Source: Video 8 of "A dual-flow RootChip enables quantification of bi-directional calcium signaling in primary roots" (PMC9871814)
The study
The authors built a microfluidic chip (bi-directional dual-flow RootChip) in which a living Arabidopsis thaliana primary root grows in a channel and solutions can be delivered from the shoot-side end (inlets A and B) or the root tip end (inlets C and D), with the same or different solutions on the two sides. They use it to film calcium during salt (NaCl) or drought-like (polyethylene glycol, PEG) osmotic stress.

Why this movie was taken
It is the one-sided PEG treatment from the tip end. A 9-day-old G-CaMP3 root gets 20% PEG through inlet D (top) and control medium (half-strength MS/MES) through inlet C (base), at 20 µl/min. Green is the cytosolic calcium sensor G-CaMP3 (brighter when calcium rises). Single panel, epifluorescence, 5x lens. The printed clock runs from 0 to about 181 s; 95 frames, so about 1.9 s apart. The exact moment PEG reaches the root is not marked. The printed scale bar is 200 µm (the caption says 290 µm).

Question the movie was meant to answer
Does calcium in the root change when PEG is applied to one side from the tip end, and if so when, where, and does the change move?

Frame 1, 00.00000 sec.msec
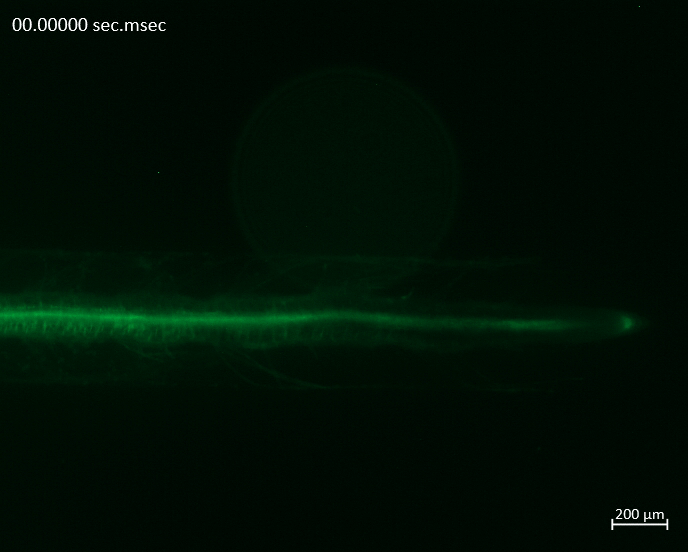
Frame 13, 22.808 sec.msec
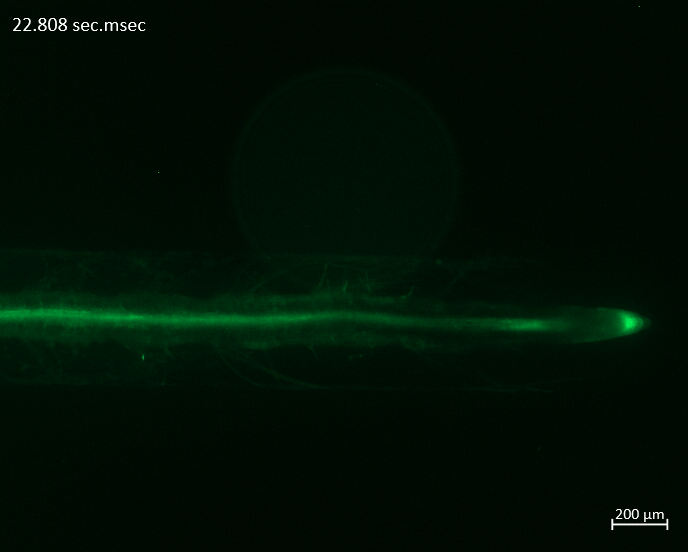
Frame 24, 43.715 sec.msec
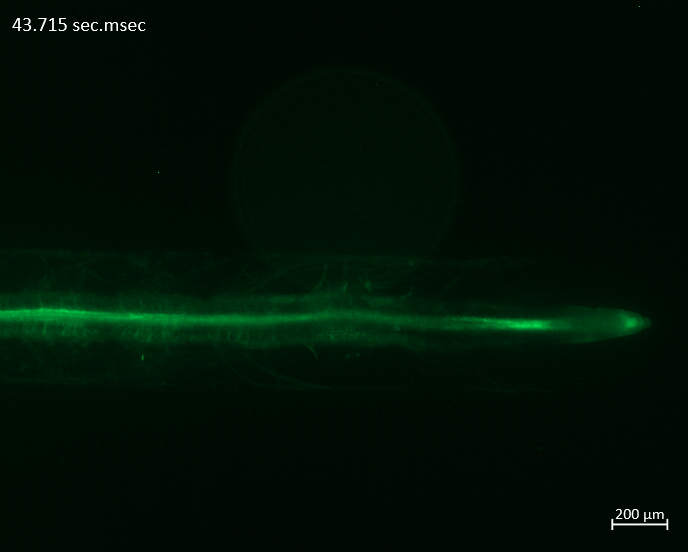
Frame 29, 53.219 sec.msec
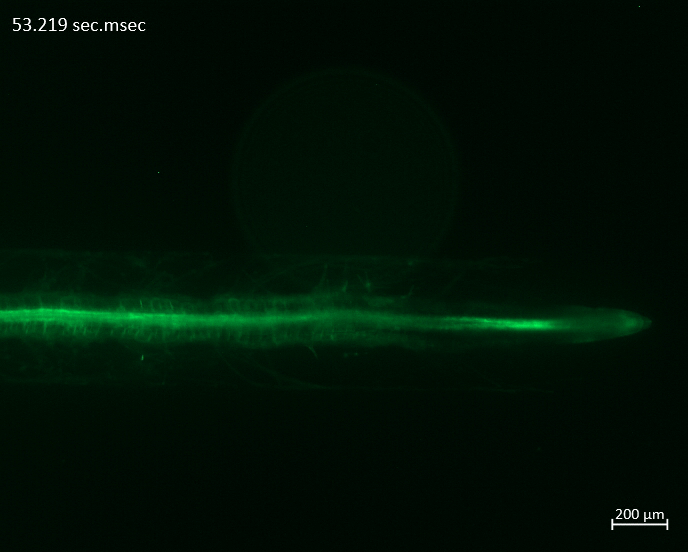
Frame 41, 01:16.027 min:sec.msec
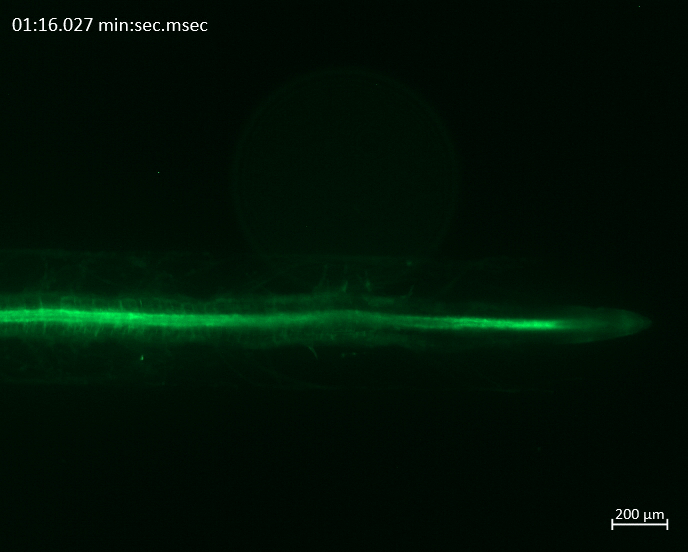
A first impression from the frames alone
The flank facing control medium responds several seconds before the flank facing PEG. Seen: cell outlines and transverse bars return on the control-facing flank from about 32-36 s, while the matching row on the PEG-facing flank becomes distinct only at about 42-57 s. PEG contact on one side alone predicts the opposite order. Inference: PEG may cross over around the tip, the two streams may differ in speed or viscosity (20% PEG is viscous and may advance slowly in its lane), or a turgor or wall signal may cross the root. The cell response may therefore follow pressure or flow rather than PEG contact.

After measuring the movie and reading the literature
Control-side flank leads only a second calcium rise
In one root given drought-like solution along one side, part of the old zone re-brightened a few seconds earlier on the control-side flank, but the treated side had already shown the larger first rise, and another root given salt equally on both sides showed an even longer gap between its flanks.

What is missing comes first: no dye was in this root's PEG lane, the inlets were not swapped, and one root was filmed. The cause of any flank order is therefore untested. What can be counted is timing, in 23 neighbouring blocks of one root.

A root with drought-like solution on one side would be expected to answer there first. The mature zone brightens twice. The first rise, at about 6-13 s, comes as hairs in the PEG-side lane are pushed. It is larger on the PEG-facing flank in 23 of 23 blocks and passes +5% earlier there in 12, with 11 ties. Against this, it peaks earlier on the control-facing flank in 19 of 23, and pixels in the control lane stir slightly one interval earlier. That flank began bright and was dimming, which may pull its peak forward. What the first reader timed is its recovery from the later trough.

In the second rise the control-facing flank leads in 17 of 23 blocks, by a median 4.4 s; shootward in 15 of 17, by 5.8 s. Tipward the lead vanishes or reverses. It is strongest in an outer band (7.1 s; 8.6 s with wider blocks) and almost absent beside the stele. The 10-20 s impression from stills was too large. Repeated frames and chip drift are excluded; tilt or focus is not.

The most useful comparison is one root given salt equally on both sides: its upper flank leads in 19 of 23 blocks by a median 17 s. A flank lead therefore needs no difference in solution, though that was salt, and the equal-PEG movie shows no consistent lead. One-sided salt favours the treated flank in only 6 of 9 blocks. One-sided PEG from the shoot end cannot decide, because its caption and Figure 6C name different inlets.

On the control-facing flank the second rise runs inward from 20 to 8 px in 3 of 3 segments, although the outermost edge is late again. This leans towards a trigger outside that flank rather than a signal crossing the root, but a flat image of a cylinder cannot prove it. Leakage around the tip, hairs, contact or tilt remain possible; the paper's dye stayed in its lane.

The paper's text, Figures 5 and 6 and Supplementary Figure 4 treat whole cross-sections and do not separate flanks. Transients to control solution and two-phase signatures are known in GCaMP3 roots. What is left as new is a small timing detail in one root, probably with an ordinary cause.

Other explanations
1. PEG itself crossed around the tip into the control lane (a subset of the main explanation, about 25% of all). For: the tip lights on both sides within a frame or two; lower flank outside-in. Against: at x 610-630 the upper tip flank is slightly ahead at frame 5 (1.24 against 1.09 of start); no tip-to-shoot slope (p=0.29), though fast flow predicts none that could be resolved; dye stays in lane. Untested here.
2. Lane labels wrong (PEG at the image bottom), about 12%. For: the V6 caption and Figure 6C disagree; the lower lane moves one interval earlier. Against: the larger first rise on the upper flank (23 of 23), and V7, with the same stated inlet, lights the upper tip corner.
3. Visibility or focus bias, about 14% as full cause. For: the lower flank is brighter and sharper; the lag nearly vanishes at 9-12 px; stele drift. Against: self-normalised half-rise still leads in the outer bands.
4. A turgor, wall or calcium signal crossing from the PEG side, about 8%. Nothing specific for it; outside-in timing on the lower flank is against it, but projection weakens that test.
5. Refractory delay of the upper flank after its larger first rise, about 6%. Rise size does not correlate with timing within a flank (rho -0.19 and -0.08); between flanks it is untested.

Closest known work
PMC9871814 (source, opened): same movie; treated-side start at the tip, no flank timing in the mature zone. It cites Stanley et al. 2018 for a transverse NaCl wave (14.1 um/s) from treated to untreated side; that paper was not retrieved or opened.
Nearest other paper opened: PMC7503278 (passages). Same: GCaMP3 Arabidopsis roots give calcium transients to control MS solution through osmotic or mechanical disturbance, and some stimuli give biphasic signatures. Different: bath application, no side-to-side comparison, no PEG lane.
PMC10286661 and PMC7570281: abstracts only: biphasic ATP signature; mechanical calcium rise in the root tip.
Left as new: only the opposite side order of the two phases in this one root.

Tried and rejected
Repeated frames and whole-field brightness drift: none. Chip movement: none above about 0.15 px. Stele glare as sole cause: disfavoured, as outer bands rise before inner ones on the lower flank. Travel along the lower flank: slope not significant. Refractory account: no within-flank correlation. Root shrinkage: the edge detector jumped between structures, no usable answer. The half-rise in a check caught the first pulse on the upper flank beyond x 240, so those V8 lags are not used. The first V7 and V3 counts (coarse blocks) are replaced by 15-px blocks with fixed windows.

